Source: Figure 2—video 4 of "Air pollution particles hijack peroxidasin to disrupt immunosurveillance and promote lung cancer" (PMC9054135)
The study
The authors expose mice to fine particulate matter from polluted air (PM1, under 1 µm) or tobacco smoke, and test what this does to lung tumours, the lung matrix and T cells.

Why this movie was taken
It belongs to an ex vivo test of T cell movement in lung tissue with and without collagenase D pretreatment. This is the PBS-pretreated control: a 50 µm frozen slice of lung from a PM1-exposed mouse. Jurkat T cells (a human T cell line), loaded with Calcein-AM (green, live-cell dye), were added at one side of the slice, left for 1 h and gently washed; the chemokine IP-10 was added at the other side. Which sides these are in the frame is not stated. Red is collagen IV. Single confocal view, no panels. The methods give one image every 3 min for 1 h, but the file has more frames than that, so the real frame interval is uncertain. No clock or scale bar is visible in the frames supplied.

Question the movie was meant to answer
Do the T cells move in this tissue, and if so how far, how fast and where relative to collagen IV?

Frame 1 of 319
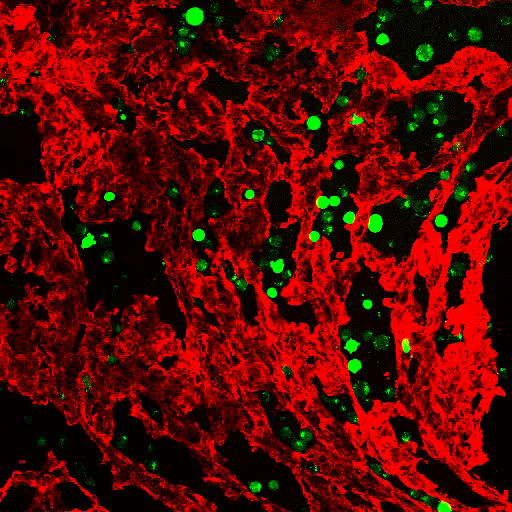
This is a reconstructed system: living human T cells placed on a mouse lung scaffold whose own cells were killed by freezing and sectioning. Collagen IV is the network-forming collagen of basement membranes, which in lung underlie the alveolar epithelium and capillary endothelium. Here it forms thick, nearly continuous sheets and strands around open spaces, probably airspaces and vessel lumens. Because this slice had only PBS, that matrix should be undigested. IP-10 (CXCL10) signals through CXCR3; in responsive T cells, this polarises actin, giving a leading edge and a trailing uropod. The test is whether Jurkat cells can follow the cue through or around this matrix.

At the start, Jurkat cells are already spread widely over the slice, many sitting in the collagen IV-poor spaces, often against their walls, and fewer overlapping dense matrix. Most bright cells are round, with no obvious front or rear; a few are lobed or angular, which could mean protrusion, blebbing or clumping. Intact live cells retain calcein after their esterases release it, so the many dim, speckled cells may be leaky or dying, poorly loaded, or simply out of focus. One frame cannot show migration, and a single optical plane cannot separate cells within matrix from cells resting on it.

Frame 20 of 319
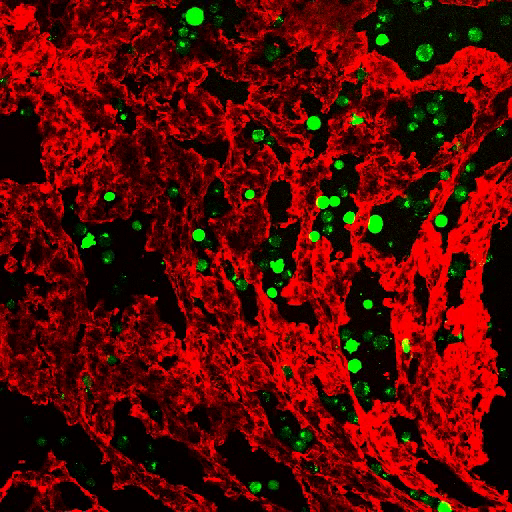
The Jurkat cells have not migrated over this interval: bright and dim cells alike keep their places relative to the collagen IV walls, and touching pairs stay together. Since the loosely placed cells in open spaces do not drift as a group either, the cells are probably adhered or settled rather than carried by fluid. One or two bright cells, such as one in the large space beside the thick curved wall, look slightly more angular than before. This could be early cortical protrusion or blebbing, but so small a change is not evidence of polarisation.

The matrix also keeps its shape, giving a stable reference for later movement. Stillness this early does not show that collagen IV is blocking the cells: the IP-10 gradient may not have built up, CXCR3 may be low on these Jurkat cells, or, with the frame interval uncertain, too little time may have passed.

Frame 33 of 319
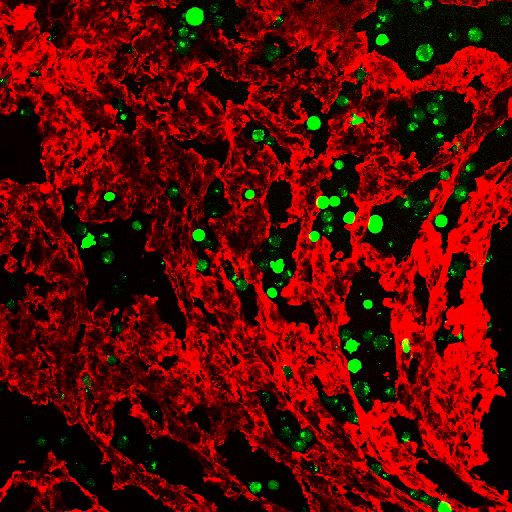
The Jurkat cells show no migration or change of shape over this interval. Round cells stay round, the lobed cell beside the wall of the left-hand airspace keeps the same outline, and every cell holds its place against the collagen IV. A crawling T cell would be expected to remodel its front and rear as it advances, and a blebbing one to change outline within minutes or less. The lobed shape therefore gives no sign here of active protrusion, and could equally be a small clump or a damaged cell.

This adds little evidence that the cells are arrested. Even the fine calcein speckle inside the dim cells looks unchanged, so these frames may repeat a single acquired image and span little or no biological time. Whether the cells are unresponsive to IP-10, held by the undigested matrix or simply slow remains open. Calcein retention also shows no loss that would mark a cell dying.

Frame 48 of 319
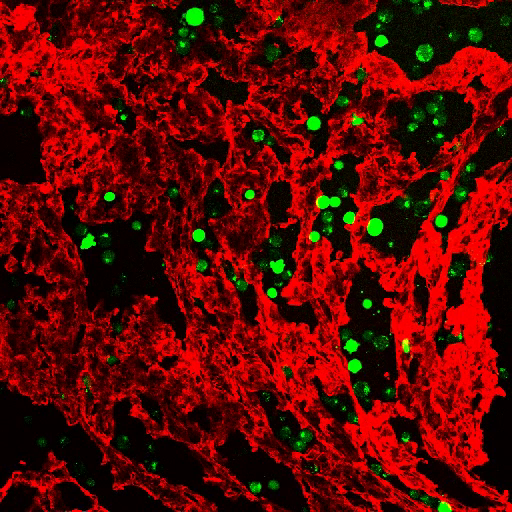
The Jurkat cells now make small local changes but still do not migrate. The large bright cell against the wall of the central-right airspace goes from a tall oval to a rounder shape. Its upper end draws in and its body shifts along the wall by well under one cell diameter. Cortical actomyosin contraction or partial loss of grip on the matrix could do this, but so could passive rolling. The lobed cell in the left-hand airspace also rearranges its outline slightly, so it may be blebbing after all. Calcein-positive specks near a small round cell in the lower-right airspace change position and are probably loose debris or vesicles.

These changes arrive together in one step between otherwise unchanged frames, supporting the idea that each acquired image is held for many frames. Most cells keep their places beside the stable collagen IV, with no shared direction of travel. This shows some freedom to shift, but not chemotaxis to IP-10.

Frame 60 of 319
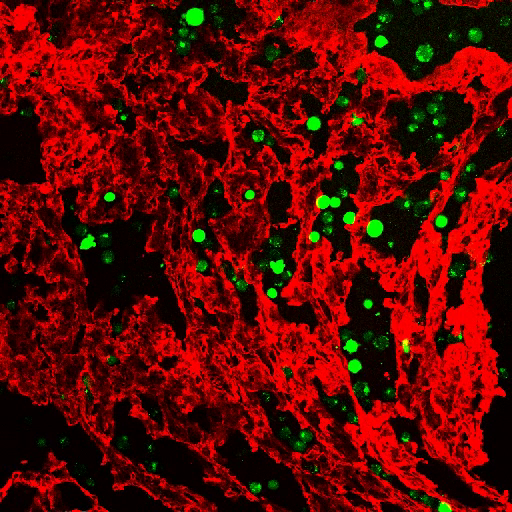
The Jurkat cells still hold their places, with small local adjustments and no migration. The large bright cell beside the central-right airspace wall slips a little further along it, by under a tenth of its diameter, and becomes rounder with no visible leading edge. Slow settling or rolling fits at least as well as crawling. The lobed cell in the left-hand airspace redraws its knobbly outline without advancing, which fits blebbing, where the cortex gives way to internal pressure, better than directed protrusion.

One dim cell along the upper edge of that same airspace loses about four-fifths of its calcein in this single image step. Faint specks stay behind in the same place, so leakage through a failed membrane is likelier than the cell coming loose, although a small move out of the optical plane remains possible.

The collagen IV walls keep their layout but look more porous: the stronger strands brighten slightly while the faint mesh between them weakens. Bleaching would dim both, so a small focus or tilt change is likelier, and nothing here suggests matrix loss in this undigested slice. With no shared direction, there is still no sign of chemotaxis to IP-10.

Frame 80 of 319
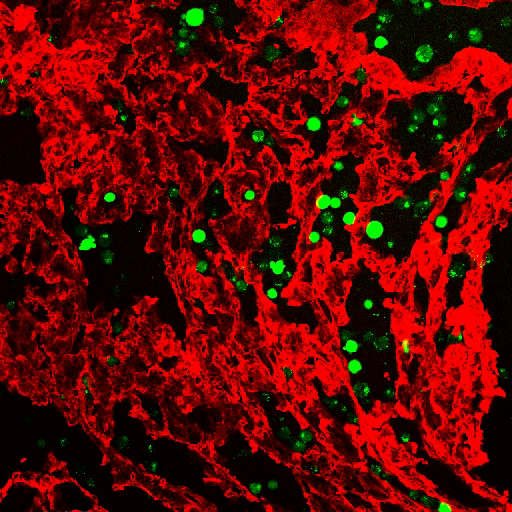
The Jurkat cells stay in place, and the one bright cell that keeps changing shape still goes nowhere. The lobed cell in the left-hand airspace flattens and spreads sideways, redistributing its knobs around much the same centre. Repeated reshaping without advance fits unstable cortical blebbing, or a fragmenting cell, better than a stable leading edge. The large round cell beside the central-right airspace wall slips only slightly further, and its neighbours keep their spacing.

These changes again arrive together, near the end of the interval. Steps recur every 20 frames, which implies 16 distinct images in the file. If these are the stated 3-min images, about 12 min have passed. Resident T cells in human lung tumour stroma crawl at about 3 µm/min [PMC4600956], so cells moving like that would have covered whole cell diameters by now. The lack of migration therefore carries more weight, though its cause remains unknown.

Collagen IV does not fade as a whole: the broad patch beside the thick upper wall brightens by nearly a tenth while most other regions barely change. A focus or tilt change explains that better than bleaching or matrix loss.

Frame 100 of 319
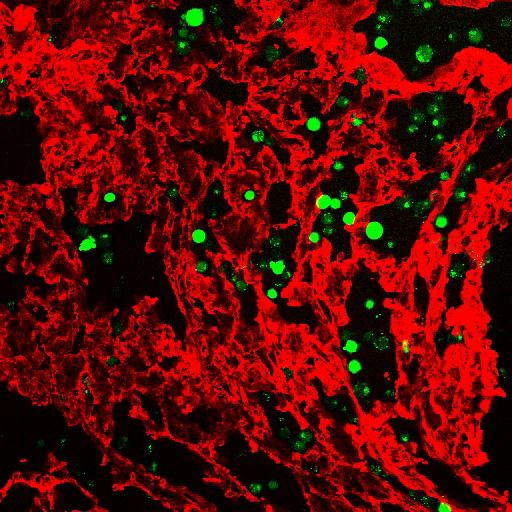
The Jurkat cells remain in place for another step, and even local reshaping is slight. The lobed cell in the left-hand airspace largely keeps the flattened form it took last time, so its cortex is not driving continuous, vigorous blebbing; a clump or fragmenting cell remains possible. The large round cell beside the central-right airspace wall slips by less than a tenth of its diameter. A small round cell in the lower-right airspace shifts by roughly a fifth of its own width, without elongating or forming a front. Neither displacement requires crawling: loose attachment and passive settling would suffice, and their neighbours do not share a direction that would suggest chemotaxis.

The dimmer cells, whose signal is not at the display ceiling, lose about a tenth of their calcein together in this step, so slow leakage, bleaching or a focus change now affects the population. Collagen IV thins in its finer meshwork while the patch beside the thick upper wall still brightens and the layout holds. Bleaching alone cannot do that, so focus or tilt is probably changing too, with no sign that cells are opening paths through the matrix.

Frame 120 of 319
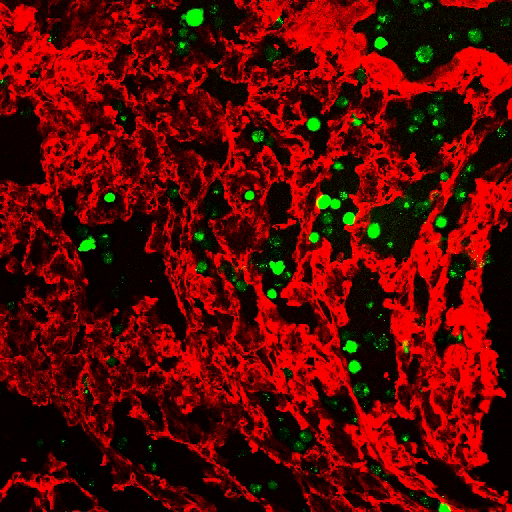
Several Jurkat cells now appear to lose membrane integrity, while the population still does not migrate. The large round cell beside the central-right airspace wall abruptly shrinks to a smaller oval, and a faint calcein haze fills the airspace around it. Calcein is small and disperses quickly, so this haze probably means leakage had just begun or was continuing. In the same image step, the bright cell in the narrow space right of the left-hand airspace and the small round cell in the lower-right airspace turn dim, each losing more than half its signal at once. Their neighbours stay bright and sharp, so focus loss is unlikely.

The change from bright to dim and speckled supports the idea that many dim cells present from the start are leaky or dead. Two of the three were enlarging first: since the start, the profile of the large cell had grown by about a tenth and that of the narrow-space cell by nearly a fifth, without crawling. Swelling before rupture fits both, and swelling precedes lysis in some regulated necrotic deaths [PMC10987646]. The small lower-right cell shrank instead, so it probably failed differently. Some immobility therefore probably reflects poor viability, not restraint by collagen IV, whose layout remains unchanged.

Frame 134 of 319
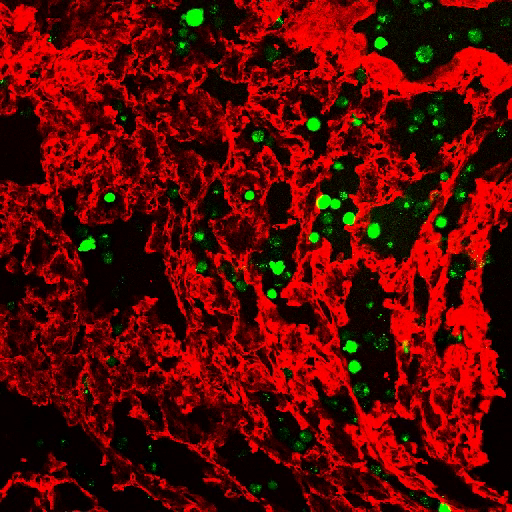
The Jurkat cells show no biological change over this interval. Bright and dim cells keep the same outlines and places against the collagen IV, and even the fine calcein speckle inside the dim cells is the same. This fits one acquired image being held between steps, so little or no real time has probably passed, and the stillness adds no further evidence of arrest.

The same caution applies to the suspected membrane rupture. The calcein haze around the shrunken cell beside the central-right airspace wall is unchanged, but that does not show that dye is trapped there or still leaking. Free calcein should spread and thin out within minutes unless the space is closed off or a cell keeps supplying it, so whether the haze fades at the next step will test the leakage reading.

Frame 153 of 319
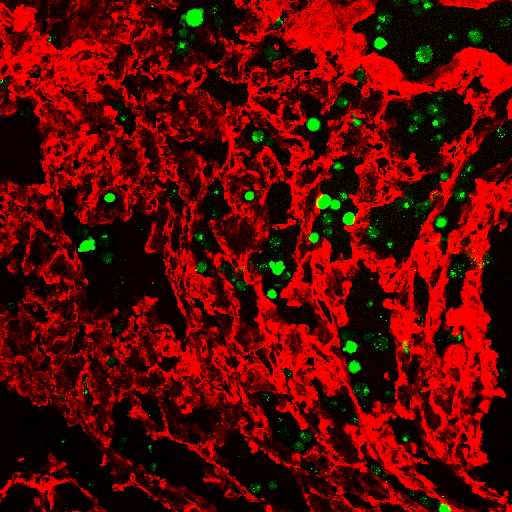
The large Jurkat cell beside the central-right airspace wall has now lost nearly all its calcein, completing the leak suspected earlier. In a single image step it turns from bright to a dim, speckled ghost in the same place, and the haze around it clears to about its level before the leak. A fading haze fits free dye diffusing away once the ruptured cell had emptied. Bright neighbours on the same wall stay sharp, which argues against focus drift or general bleaching as the cause of so sudden a loss.

This gives a visible route from intact cell to dim, speckled remnant, so many of the dim cells are probably dead. The cell in the narrow space right of the left-hand airspace, which dimmed abruptly last time, loses about half of what remained. The large bright cell at the upper edge keeps the small lobe on one side that it already had, possibly a bleb, and does not advance.

The other bright cells hold position against an unchanged collagen IV layout. If images are 3 min apart, about 21 min have passed without chemotaxis, and continuing cell death makes matrix restraint harder to infer.

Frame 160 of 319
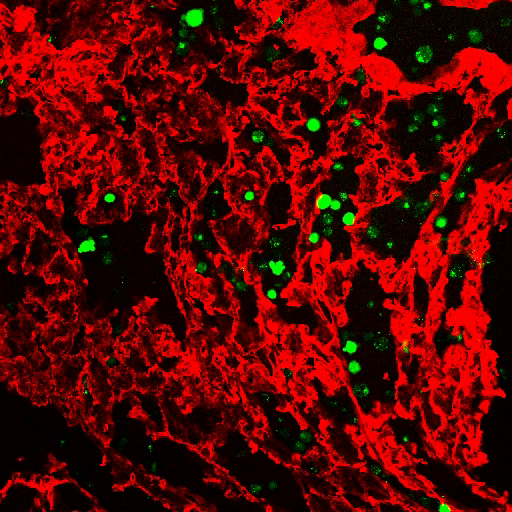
The Jurkat cells still do not migrate, and no further cell clearly ruptures in the image step that falls at the end of this interval. The knobbly cell in the lower-right airspace and most strongly calcein-retaining cells keep their places against the collagen IV walls. Sudden emptying is therefore sporadic, cell by cell, as expected if individual membranes fail at different times.

Beneath those sudden losses, calcein also falls gradually across the population: dim cells lose roughly a tenth in this step, and the round cell below the knobbly one fades by a similar amount. The brightest cells sit at the display ceiling, so their steady look does not show that they lose nothing. Bleaching, slow leakage and a focus change could each contribute, and only the abrupt losses point clearly to rupture.

The fine speckle of the dim cells beside that pair shifts slightly, which loose vesicles or debris could do without active transport. The lobed cell in the left-hand airspace barely changes outline, so its reshaping is intermittent at most.

If steps are 3 min apart, about 24 min have passed. Cells that still hold calcein also fail to polarise or advance, so death alone does not explain the immobility; weak IP-10 response and matrix restraint both remain possible.

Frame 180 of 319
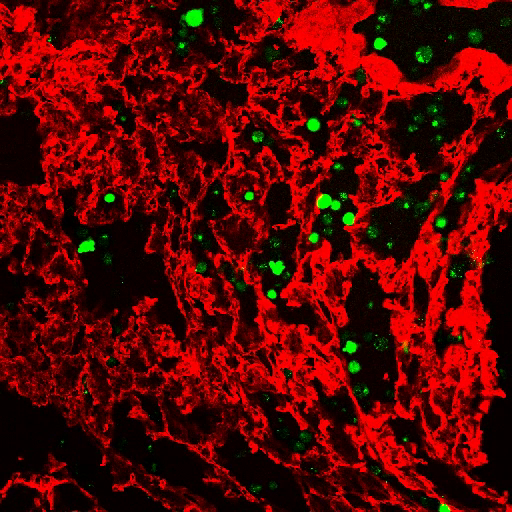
The Jurkat population stays put through one more image step, with no clear new rupture and no cell advancing. The knobbly cell in the lower-right airspace keeps its brightness and its place beside the collagen IV, but the round cell below it loses about a tenth of its calcein, much as the dimmer cells do, so gradual loss continues without sudden emptying. The lobed cell in the left-hand airspace changes its outline only slightly around the same centre, which still does not amount to a leading edge.

The dim cells keep their speckle while the dye around it stays low, although the pattern in one beside the knobbly cell shifts a little. Free cytosolic calcein should escape through a failed membrane, so the residual specks are probably dye trapped in vesicles or organelles, moving passively.

If steps are 3 min apart, about 27 min have passed. Absence of migration by intact cells is now consistent across many steps, but cannot separate weak IP-10 response from restraint by the matrix, whose layout is unchanged.

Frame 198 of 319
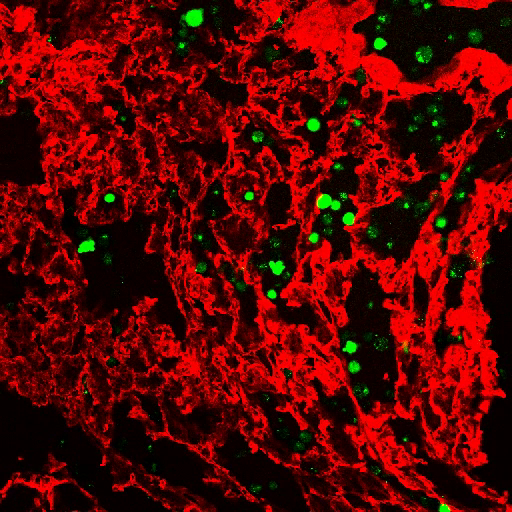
The Jurkat cells and the matrix show no biological change here: the bright cells, the lobed cell in the left-hand airspace and the dim, speckled cells all keep the same outlines and positions against the collagen IV. Even the fine calcein speckle, which shifted in some dim cells at earlier image steps, is the same, so this is probably a single acquired image being held.

Little or no real time has therefore passed, and the estimate stays at about 27 min if steps are 3 min apart. This stillness should not be counted as further evidence of arrest, nor the steady calcein as evidence that the remaining bright cells are surviving. The next image step will show whether they keep their dye and still fail to polarise.

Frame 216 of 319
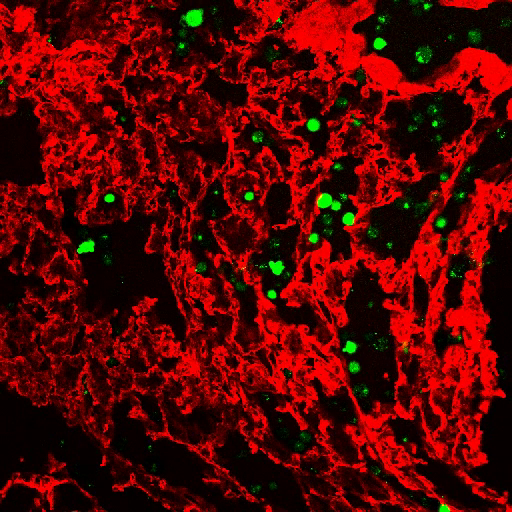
The round Jurkat cell below the knobbly one in the lower-right airspace is visibly losing calcein. It drops by about a sixth in this image step without moving, continuing a gradual decline that has now taken about half its starting signal. The other dim cells fall by about an eighth, so much of the loss is shared and could be bleaching or a focus change, with slow leakage a possible extra in this cell. Unlike the earlier rupture, no dye haze surrounds it. The cell on the far wall of the central-right airspace fades in the same gradual way, while the bright cell on its near wall stays at full display brightness.

The knobbly cell above it keeps its place, with a slightly more distinct knob on one side. A bleb or an attached fragment fits better than a leading edge, because the body does not follow.

If steps are 3 min apart, about 30 min have passed. Calcein-retaining cells still show no chemotaxis, and the collagen IV layout is unchanged.

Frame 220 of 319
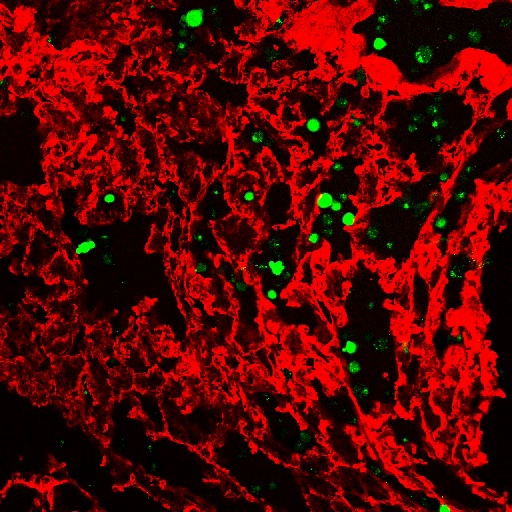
The lobed Jurkat cell in the left-hand airspace reshapes again in this image step without migrating. Its separate knobs draw into a more compact, elongated body along a slant, about twice as long as wide, while its centre moves by much less than a cell length. Elongation could resemble polarisation, but this cell has changed outline repeatedly around much the same place. Bleb retraction, or a loose clump or fragmenting cell turning in place, fits at least as well, and only later advance along this axis would favour crawling.

The round cell below the knobbly one in the lower-right airspace loses about another sixth of its calcein, faster than the roughly one-tenth shared by other dim cells, but shows neither abrupt emptying nor a dye haze. Slow leakage is possible on top of the general fade, and rupture remains unconfirmed.

The near wall of the central-right airspace still carries a bright cell, while the cell on its far wall keeps fading in place beside an unchanged collagen IV layout. If steps are 3 min apart, about 33 min have passed, still without shared movement that would suggest chemotaxis.

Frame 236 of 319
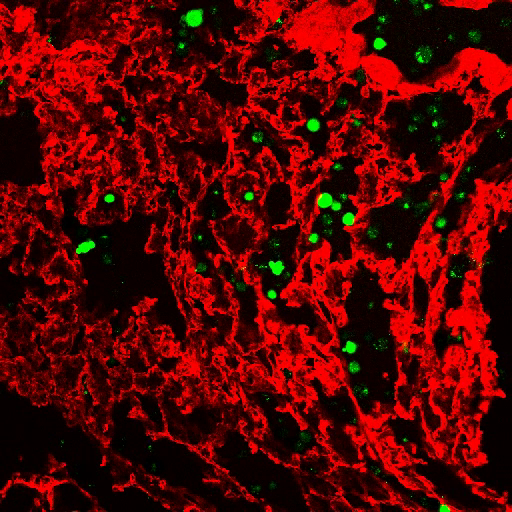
The Jurkat cells show no biological change over this interval. The compact, slanted form of the lobed cell in the left-hand airspace, the uneven calcein of the round cell below the knobbly one in the lower-right airspace, and even the fine speckle of the dim cells are all the same as before. This again fits one acquired image being held, so the estimate stays at about 33 min if steps are 3 min apart.

Both open questions therefore remain untested. The lobed cell's elongation cannot be called stable polarity just because it persists here, and the round cell's steady signal does not show that its membrane has resealed or that leakage has stopped. Likewise, this stillness adds nothing to the case for arrest by collagen IV or for a weak IP-10 response.

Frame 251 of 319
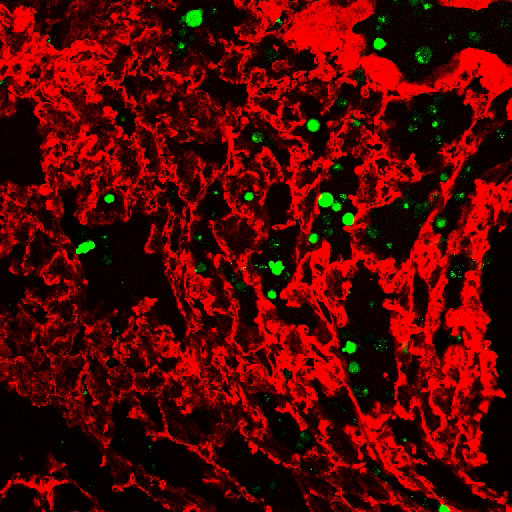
The round Jurkat cell below the knobbly one in the lower-right airspace dims by about a tenth in this image step, no more than the other dim cells, and stays in the same place. Its loss here therefore needs only whatever affects the population, such as bleaching or slow dye loss; a leak of its own is possible but not shown. The knobbly cell directly above it keeps its signal, as does the bright cell on the near wall of the central-right airspace, though a cell at the display ceiling could hide such a loss. The cell on the far wall fades with the rest.

The lobed cell in the left-hand airspace keeps its slanted, elongated form but does not advance along that axis. That weakens polarised crawling as the explanation and leaves a resting clump, a fragmenting cell or one with retracted blebs.

If steps are 3 min apart, about 36 min have passed. In the smaller space beside the central-right airspace, the larger cell of a touching bright pair shifts by just under a tenth of its diameter and stays round. Beside an unchanged collagen IV layout, calcein-retaining cells still show no chemotaxis to IP-10.

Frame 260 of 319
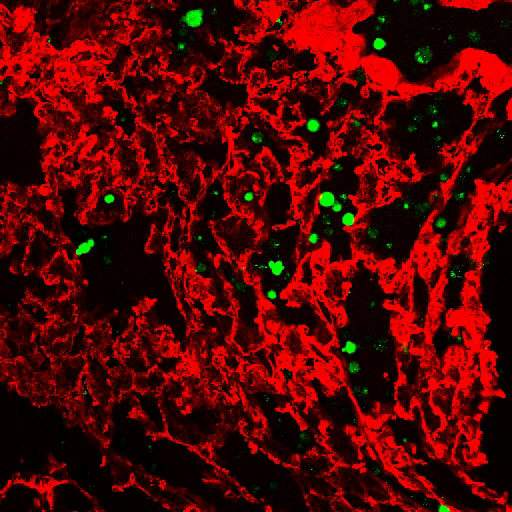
The Jurkat cells still do not migrate in this image step. The lobed cell in the left-hand airspace separates again into a chain of distinct knobs along a slightly steeper slant, with its centre nearly fixed. A polarised T cell would be expected to keep one continuous body behind its front, so a clump or fragmenting cell pivoting in place is now the better reading, although blebbing remains possible.

In the smaller space beside the central-right airspace, the larger cell of the touching bright pair shifts by about a tenth of its diameter, slightly away from the collagen IV, and stays round. Its smaller partner shifts about as far, partly the opposite way, while the bright cell on the nearby wall does not move. Two loosely attached cells rolling around each other would do this without crawling.

The round cell below the knobbly one in the lower-right airspace keeps its place but loses about a fifth of its calcein, twice the general fade, so slow leakage is probable, though unproven.

If steps are 3 min apart, about 39 min have passed without chemotaxis, and the collagen IV layout is unchanged.

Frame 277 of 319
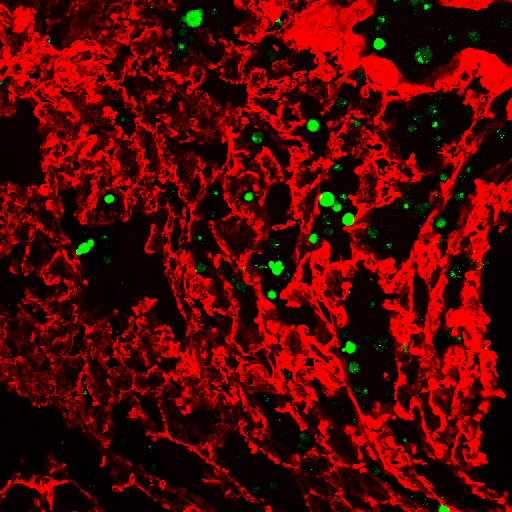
The Jurkat cells show no biological change over this interval. The chain of knobs in the left-hand airspace, the round bright cells on the central-right airspace wall and the mottled cell below the knobbly one in the lower-right airspace all keep the same outlines, calcein signal and places against the collagen IV. Even the fine speckle inside the dim, probably dead cells is the same, so this is most likely one acquired image being held, and the estimate stays at about 39 min if steps are 3 min apart.

The stillness therefore adds nothing to the case for restraint by the matrix or for a weak IP-10 response. It also cannot show whether the mottled cell has stopped leaking, or whether the chain of knobs is a stable clump or a cell still fragmenting; both need the next image step.

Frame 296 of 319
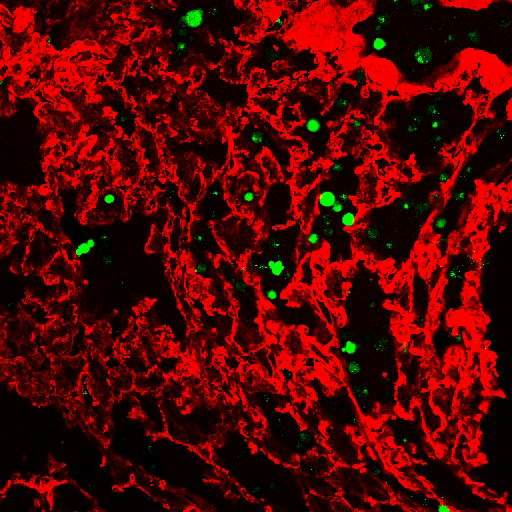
The Jurkat cells make one more image step without migrating, and this time almost nothing reshapes. The chain of knobs in the left-hand airspace keeps the same slant and spacing, so it is not visibly fragmenting at this step. A settled clump, or a cell already broken up, now fits better than active blebbing or crawling.

The mottled cell below the knobbly one in the lower-right airspace stays in place and its calcein drops by about a seventh, but it does not empty suddenly. That is about twice the loss of other dim cells in this step, so slow leakage that leaves dye in internal compartments remains plausible. In the smaller space beside the central-right airspace, the larger cell of the bright pair stays bright and round, shifting at most marginally, as passive settling would allow.

If steps are 3 min apart, about 42 min have passed. Calcein-retaining cells still show no front or shared direction beside an unchanged collagen IV layout, which leaves weak IP-10 response, poor cell health and matrix restraint unseparated.

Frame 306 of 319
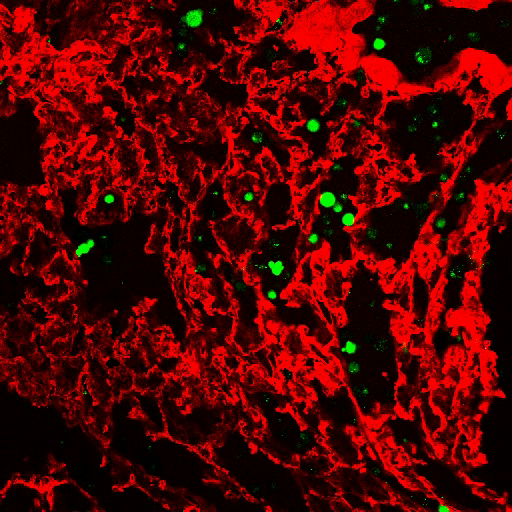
The calcein-retaining Jurkat cells go through one more image step without migrating. In the smaller space beside the central-right airspace, the larger cell of the touching bright pair slips by less than a tenth of its diameter and stays round; its smaller partner also shifts slightly, and the bright cell on the nearby wall keeps its place. The chain of knobs in the left-hand airspace keeps its slant. The mottled cell below the knobbly one fades only as much as other dim cells and does not empty. The dim, speckled remnants fade a little further, with no sign that any recovers.

If steps are 3 min apart, about 45 min have passed, and this may be the last distinct image. Intact cells form no front and share no direction beside an unchanged collagen IV layout. The movie therefore shows no chemotaxis, but without a test of IP-10 responsiveness it cannot assign that to the matrix. The doubt is real: in one study, Jurkat cells not engineered to carry CXCR3 had almost none on their surface and did not migrate to CXCL10 [PMC514893].

